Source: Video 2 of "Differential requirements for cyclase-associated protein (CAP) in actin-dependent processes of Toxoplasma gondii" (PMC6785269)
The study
CAP is a predicted regulator of actin in this intracellular parasite. The authors delete the CAP gene in tachyzoites of the RH strain, put back either the normal gene or one of its two protein isoforms (short or long), and test what CAP does in processes thought to depend on actin.

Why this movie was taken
It is one of four matching live recordings, one per parasite line; this one is the deletion line (∆CAP), with no CAP put back. Parasites were grown for 30 h in a monolayer of human foreskin fibroblasts, where they multiply inside a vacuole. The parasites express mCherry (red) as a general fluorescent label; the host cells are not labelled. BIPPO, a phosphodiesterase inhibitor used to induce egress (exit from the host cell), was added to 50 µM at 0 s. Single panel, live fluorescence microscopy at 37 °C, one image every 1.8 s; the printed clock runs from 0 to about 119 s. Scale bar 10 µm.

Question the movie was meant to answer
How do parasites without CAP respond to BIPPO over about two minutes, whether and when do they leave the vacuole, and how do they move?

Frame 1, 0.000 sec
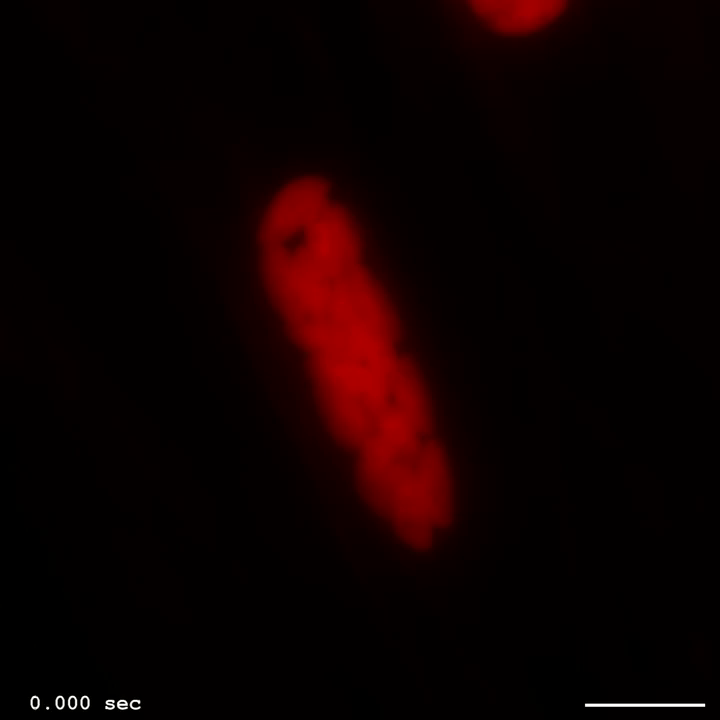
The tachyzoites sit packed inside a parasitophorous vacuole in an unlabelled fibroblast, where they have been dividing for 30 h. Cytosolic mCherry fills the parasites, so the vacuole membrane and the host cell around them can't be seen.

In normal parasites, BIPPO blocks cGMP breakdown. The rise in cGMP activates protein kinase G, which raises calcium and triggers microneme secretion, releasing adhesins and a perforin-like protein that weakens the vacuole membrane. Calcium signalling also starts gliding, in which myosin A pulls on short-lived actin filaments beneath the plasma membrane. CAP is expected to bind actin monomers and help recycle them for new filaments. Deleting it therefore tests whether the parasites can still build the motor's track quickly enough to leave, even if the signal arrives normally.

At 0 s, the parasites are still intracellular and show no sign of egress. They form one compact, elongated mass about 33 µm long and 8–9 µm wide, with only small unlabelled gaps between tightly apposed cells and no parasite outside it. They are not arranged in a clear rosette, which might reflect the loss of CAP or simply confinement by a narrow host cell. A second group of parasites, probably another vacuole, lies partly outside the field.

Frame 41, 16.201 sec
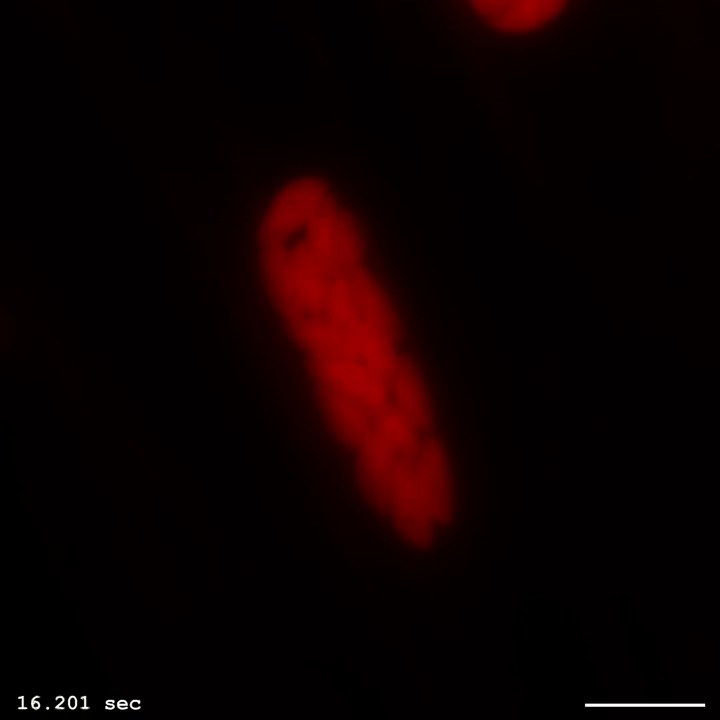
The parasites have not begun to leave: over the first 16 s after BIPPO, the tachyzoites stay packed in the same elongated mass, and none glides, twists past a neighbour or crosses the vacuole's edge. The mass keeps its outline, and the unlabelled gap near one end stays in place. The boundaries between some parasites look slightly clearer, which could be an early loosening of their packing, but a small focus shift would look the same.

This quiet period is probably the signalling lag, while BIPPO enters the cells and cGMP and then calcium rise. Neither those messengers nor microneme secretion is labelled, so the upstream steps may already be under way without visible movement. Parasites with normal CAP also need time to respond to BIPPO, so this stillness can't yet be blamed on poor actin turnover. The neighbouring group, as far as it is in view, is equally still.

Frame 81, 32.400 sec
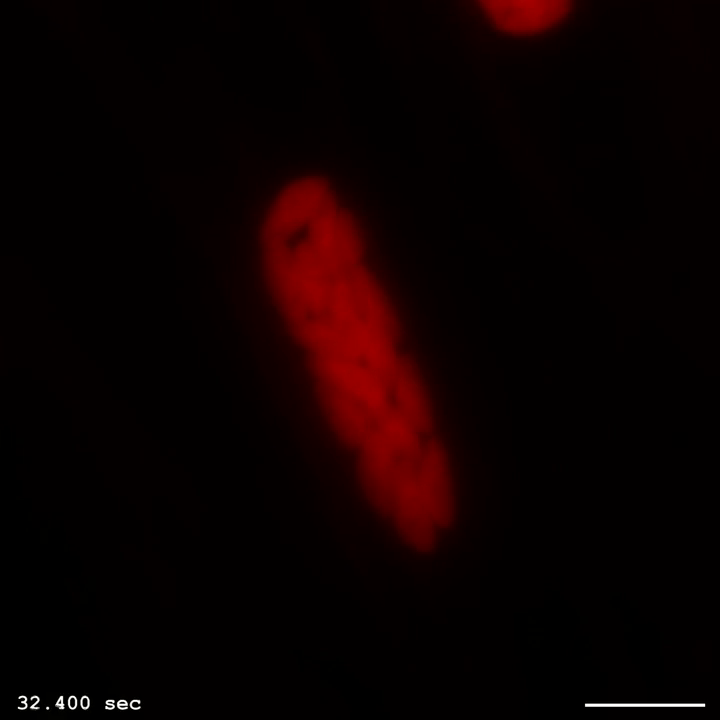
The parasites are still held in the vacuole at 32 s, and none has visibly started gliding. Each keeps its place against its neighbours, and the unlabelled gaps between them persist. Some boundaries are a little sharper, but the cells have not spread apart, so the possible loosening noted earlier has not developed into separation. The neighbouring group shifts by about 0.6 µm, mostly after 20 s, while the main mass moves 0.1 µm or less. Stage drift would have moved both, so its host cell may be shifting or its parasites may be starting to stir, though this is not egress.

In other work, parasite calcium peaks about 15 s after this dose of BIPPO (PMC9624417). In the matching recordings, vacuoles with normal CAP or the long isoform have begun to break up by 20–29 s, while the main vacuoles with only the short isoform are still packed. This vacuole is therefore later than the normal-CAP examples, but one vacuole cannot show that losing CAP is the reason.

The parasites aren't squirming against a barrier, which suggests motility has not yet switched on rather than that moving cells are trapped. Without CAP, they may be slow to assemble enough actin filaments for myosin A, but a late calcium rise or late microneme secretion would look the same with mCherry alone.

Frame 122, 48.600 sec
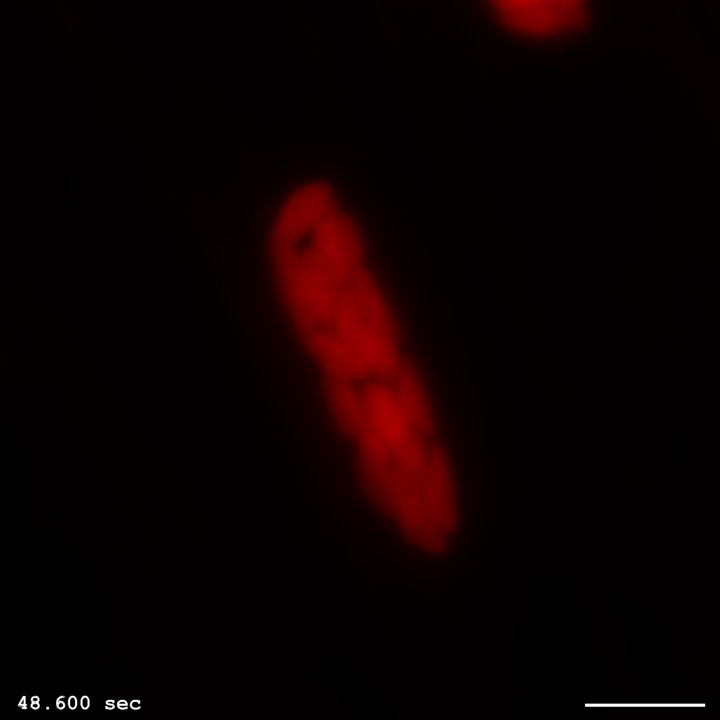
The tachyzoites are starting to move inside the vacuole, though none has left it. From about 40 s, those near the middle of the mass shift against their neighbours. A narrow boundary between the two halves becomes clearer, then opens into an unlabelled gap by 48.6 s, and the parasite just beyond it looks brighter, probably because it has moved into focus or now overlaps another. The change is local, as the older gap near one end persists.

The neighbouring group turns from smooth to lobed by 48.6 s. Its similar timing favours a shared response to BIPPO over drift, although a focus change may sharpen some outlines.

Calcium signalling has probably now reached the motor, and parasites without CAP can apparently still build enough actin filaments for some force. The movement is small, so weak motility or an intact vacuole membrane could be holding them in. Membrane weakening that lets packed cells relax could also open the gap without gliding.

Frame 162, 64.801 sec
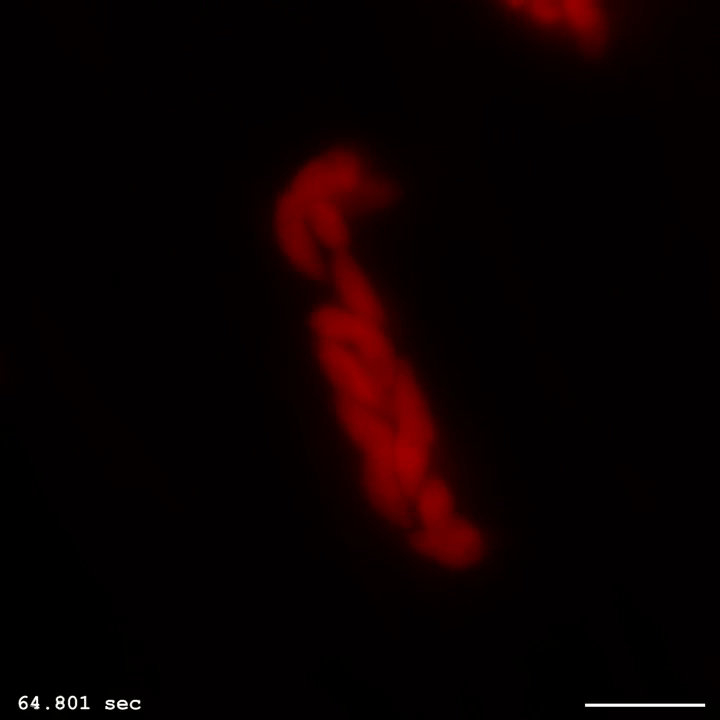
The tachyzoites have switched on directed movement and are pushing past the vacuole's old outline, so losing CAP does not abolish the motility used for egress. The first to extend is at the lower end, where one parasite hooks over 1 µm beyond the old tip by 56 s. Activity then rises sharply: by 59.4 s individual crescent-shaped cells stand apart, and by 61.2 s another parasite emerges, out of focus, at the opposite end. At 64.8 s parasites at both ends reach nearly 4 µm beyond the old outline, and a single slender cell bridges the opening between the upper group and the rest.

The upper group's leading edge advances at roughly 0.7 µm/s, which fits gliding by myosin A on actin better than passive relaxation of packed cells, the alternative raised earlier. Extension at both ends suggests the vacuole membrane has been breached or greatly weakened, but neither it nor the host membrane is labelled, so these cells may still be inside the host. The neighbouring group also separates and extends, supporting a shared BIPPO response.

Most parasites in the middle stay bunched, so movement is staggered. Break-up starts about 30–40 s later than in two vacuoles with CAP restored in the matching recording, yet close to one with only the short isoform (54 s). The lag therefore looks long, but its variation between vacuoles is too large to blame lost CAP from this one.

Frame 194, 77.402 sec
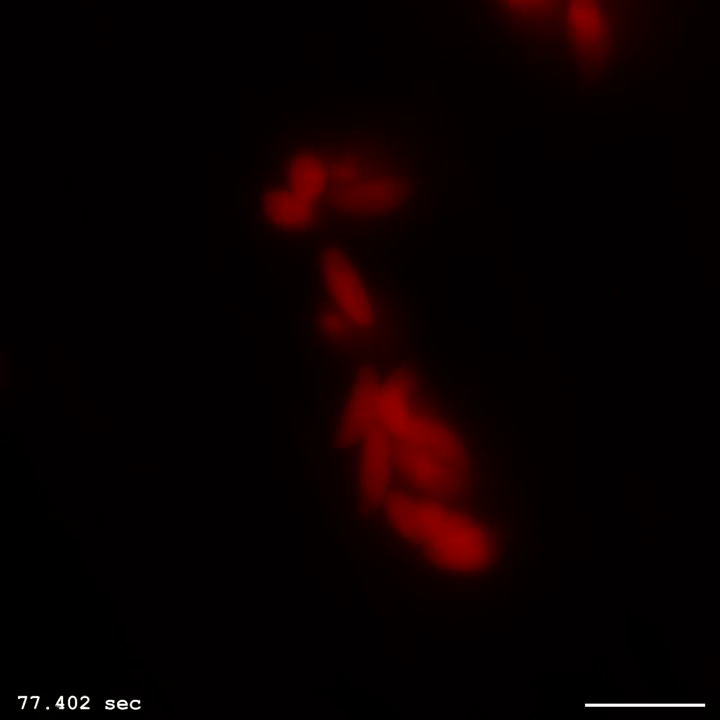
The vacuole's occupants are breaking up into separate cells, but the parasites are dispersing slowly and most have not gone far. Until about 72 s the middle tachyzoites slide past one another and bunch toward the lower end, one drawn out as a narrow strand. By 75.6 s the strand is gone and they have splayed apart, some about 2 µm beyond the old flank. This fits gliding by myosin A, now in many cells at once.

Activity is uneven: the slender bridging cell stays almost in place, now isolated, so it may not have started its motor or may lack adhesion. Beside it remains a small, dim body. It was the knob-like end of the drawn-out parasite, joined to the strand until 72 s and separate by 73.8 s, and it then blurs. It is therefore more likely part of a parasite leaving the focal plane, perhaps through a narrow opening, than a residual body left from division. At the upper end, the crescent cells have become short, rounded profiles, probably tilted or twisted out of the focal plane.

Cells beyond the old outline may still be inside the unlabelled host. Starting is clearly uneven between neighbours, which weak motor assembly without CAP could explain, but so could differences in signalling or adhesion.

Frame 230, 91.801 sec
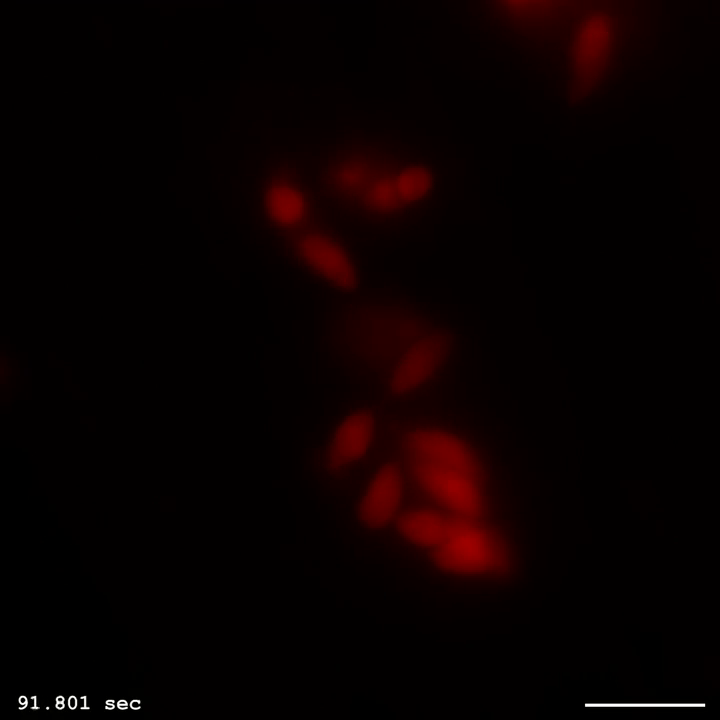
The tachyzoites are now gliding out individually, but slowly, and some are probably squeezing through tight openings. At the upper end, one parasite grows a small knob at its tip around 81 s. By 91.8 s the knob is a round lobe joined by a narrow waist to a shrinking rear, as expected if the cell is passing through a hole in the vacuole or host membrane, though an overlapping cell could mimic this. A middle parasite on the flank of the lower cluster shows a smaller, similar pinch, and its outer knob gradually blurs.

Another middle parasite slides about 3 µm clear of the cluster, mostly before 86 s, and the neighbouring vacuole also sends one further into view. The parasite at the lower tip keeps pushing outward, by about 1.4 µm since 77 s. The rounded upper profile shrinks and vanishes by 88 s, so it probably moved out of focus.

The bridging cell moves about 3 µm after 84 s, so it was a late starter rather than inactive. The dim body beside it has spread into a broad haze, which supports a defocusing parasite. Short, staggered advances and waists are not peculiar to this line: parasites with CAP restored show them too in the matching recording, after a faster initial burst. They may reflect resisting membranes rather than poor actin turnover.

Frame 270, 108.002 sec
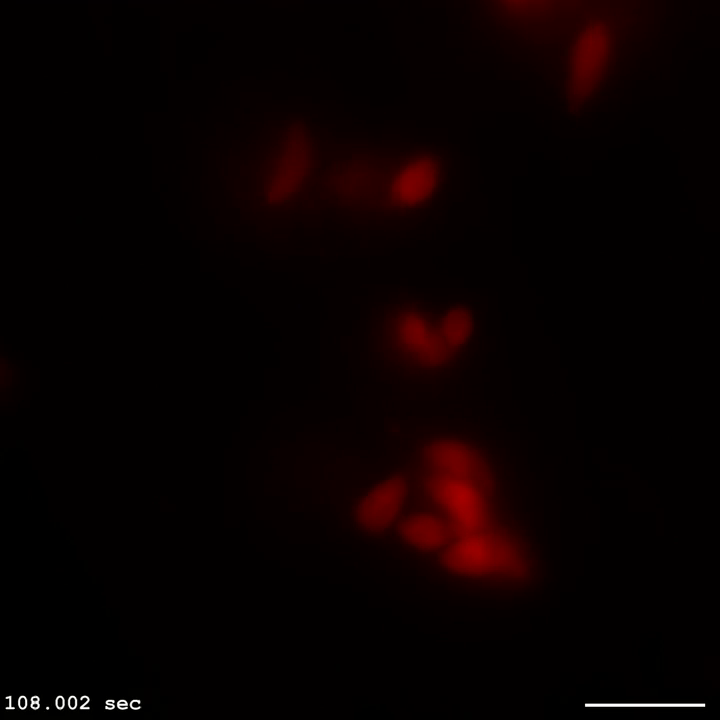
The tachyzoites keep leaving one at a time, several through narrow waists and some out of the focal plane. The pinched parasite on the lower cluster's flank shrinks to a small dot by 97 s and is gone by 99 s, while an out-of-focus haze builds up just beyond it. Its front has probably passed through an opening and above or below the focal plane, drawing the rear after it. The elongated cell near the upper end fades by about 103 s, nearly in place, so it probably also tilted or glided vertically.

The pinched parasite at the upper end becomes a single oval by 108 s. Its front grew as its rear shrank, supporting transit through a tight opening over overlap, and taking roughly 20 s. The rounded cell opposite makes a similar exchange: from about 94 s a dim, slender extension grows from it while the round body shrinks to a remnant by 106–108 s. Squeezing explains this better than simple tilting. A middle parasite now grows a knob at its tip. Beside it, the haze sharpens into a lobe, strengthening the case for a parasite.

At least five parasites remain clustered below. Most barely shift, but the outermost pushes about 1.5 µm further out, so the cluster is not inert. Force generation clearly persists without CAP; slow passage alone does not show that it is weak.

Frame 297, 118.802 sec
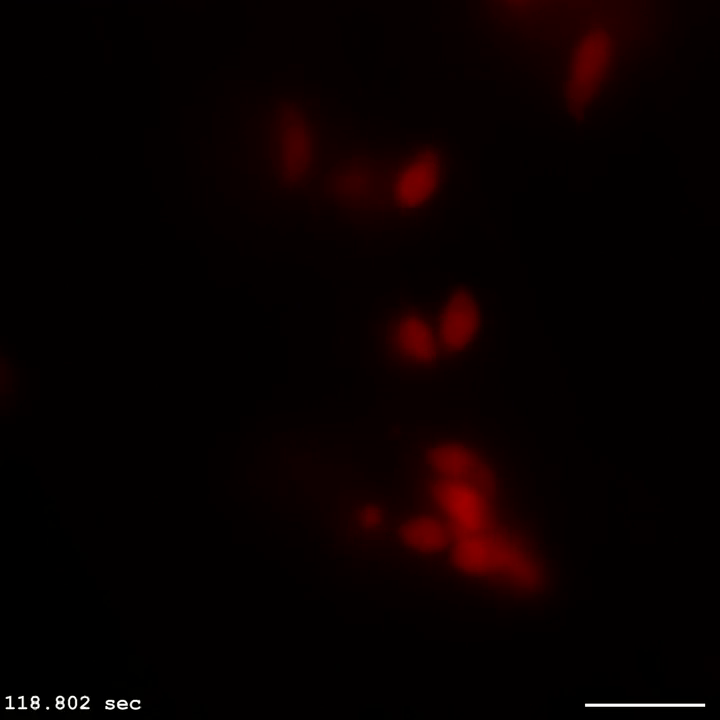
The tachyzoites without CAP are still completing slow, individual exits almost two minutes after BIPPO. In the middle pair, the knobbed parasite's front swells from about 3 to 5 µm long while its rear shrinks away, leaving two separate ovals by about 117 s. This repeats the front-for-rear exchange seen at the upper end, supports passage through a tight opening, and shows that at least some of these parasites can finish the squeeze.

On the lower cluster's flank, a parasite holds its shape until about 112 s, then shrinks to a 2 µm dot at its outer end while the out-of-focus haze beyond it strengthens. It is probably passing out of the focal plane through a vertical opening, like the cell lost earlier beside this cluster. The slender upper parasite advances less than 2 µm.

At least five parasites remain bunched, though the outermost extends a further 1 µm or so and now reaches about 9 µm beyond the old outline, as far as any clearly visible parasite from this vacuole. Losing CAP therefore permits force generation and exit, but dispersal is patchy and incomplete. In the matching recording with CAP restored, parasites spread over 20 µm by this time, although some there also stop early. Poor actin turnover could explain the smaller spread, but so could the later start or a more confining host cell.

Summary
BIPPO blocks cGMP breakdown. In other work, this activates protein kinase G, raises calcium, triggers microneme secretion and starts actin–myosin gliding; CAP is expected to help supply the actin. None of these steps is labelled here. Without CAP, the tachyzoites stayed packed and still until about 40 s, then shifted slightly against their neighbours. After about 56 s activity rose sharply: by 64.8 s parasites at both ends reached nearly 4 µm past the mass's old outline, moving briefly at about 0.7 µm/s. From about 75 s the mass broke into separate parasites, which mostly advanced singly and in short steps. Three showed a front growing as the rear shrank, over roughly 13–20 s, consistent with squeezing through tight openings. Two on the flank of the lower cluster shrank to dots as haze built up beyond them, probably passing out of focus the same way. At 118.8 s at least five remained bunched, although the one at the lower tip had kept creeping outward at about 0.1 µm/s, and the clearly visible parasites lay within about 10 µm of the original outline.

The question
Parasites without CAP do respond to BIPPO: they are still at 32.4 s, clearly moving by 64.8 s, separated by 91.8 s and partly dispersed by 118.8 s. They probably begin to leave the vacuole at about 60 s, one by one. The exact exit time is uncertain because neither the vacuole nor the host membrane is labelled, and some cells leave the focal plane. By the same measure of movement, break-up began at about 58 s here, at 20 and 27 s in two vacuoles with CAP restored, at 27–29 s in two with the long isoform, and at 54–81 s in three with the short isoform. Parasites with restored CAP first burst outward together and spread over 20 µm. Egress without CAP therefore looks later and less dispersive than with normal CAP in these examples. With one fully visible vacuole, and wide variation within the short-isoform recording, this is not proof. Nor does the movie separate poor actin turnover from slow signalling or secretion.

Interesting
1. Both vacuoles were clearly active by about 60 s, yet parasites within the main one started unevenly. A shared signal may set onset while motor assembly varies between cells. Confidence is low to moderate, with two vacuoles. A calcium sensor imaged with an actin chromobody would show whether late starters lack calcium or filaments.

2. Several parasites apparently squeezed through tight openings, taking roughly 13–20 s. Parasites with CAP restored show similar waists, one lasting about 16 s, so slow passage is not a clear sign of lost CAP; a resisting membrane is a plausible shared cause. Confidence in constriction is moderate; its cause is unknown. Labelled vacuole and host membranes, imaged in 3D in all four lines, would locate the holes and time each passage.

3. At least five parasites stayed clustered after neighbours dispersed, while the outermost crept on for a minute. The others might be tethered at their basal ends, unable to adhere, or still enclosed. Confidence in their persistence is high, but in any cause low. A residual-body marker, a microneme secretion assay and longer recording could distinguish these possibilities.

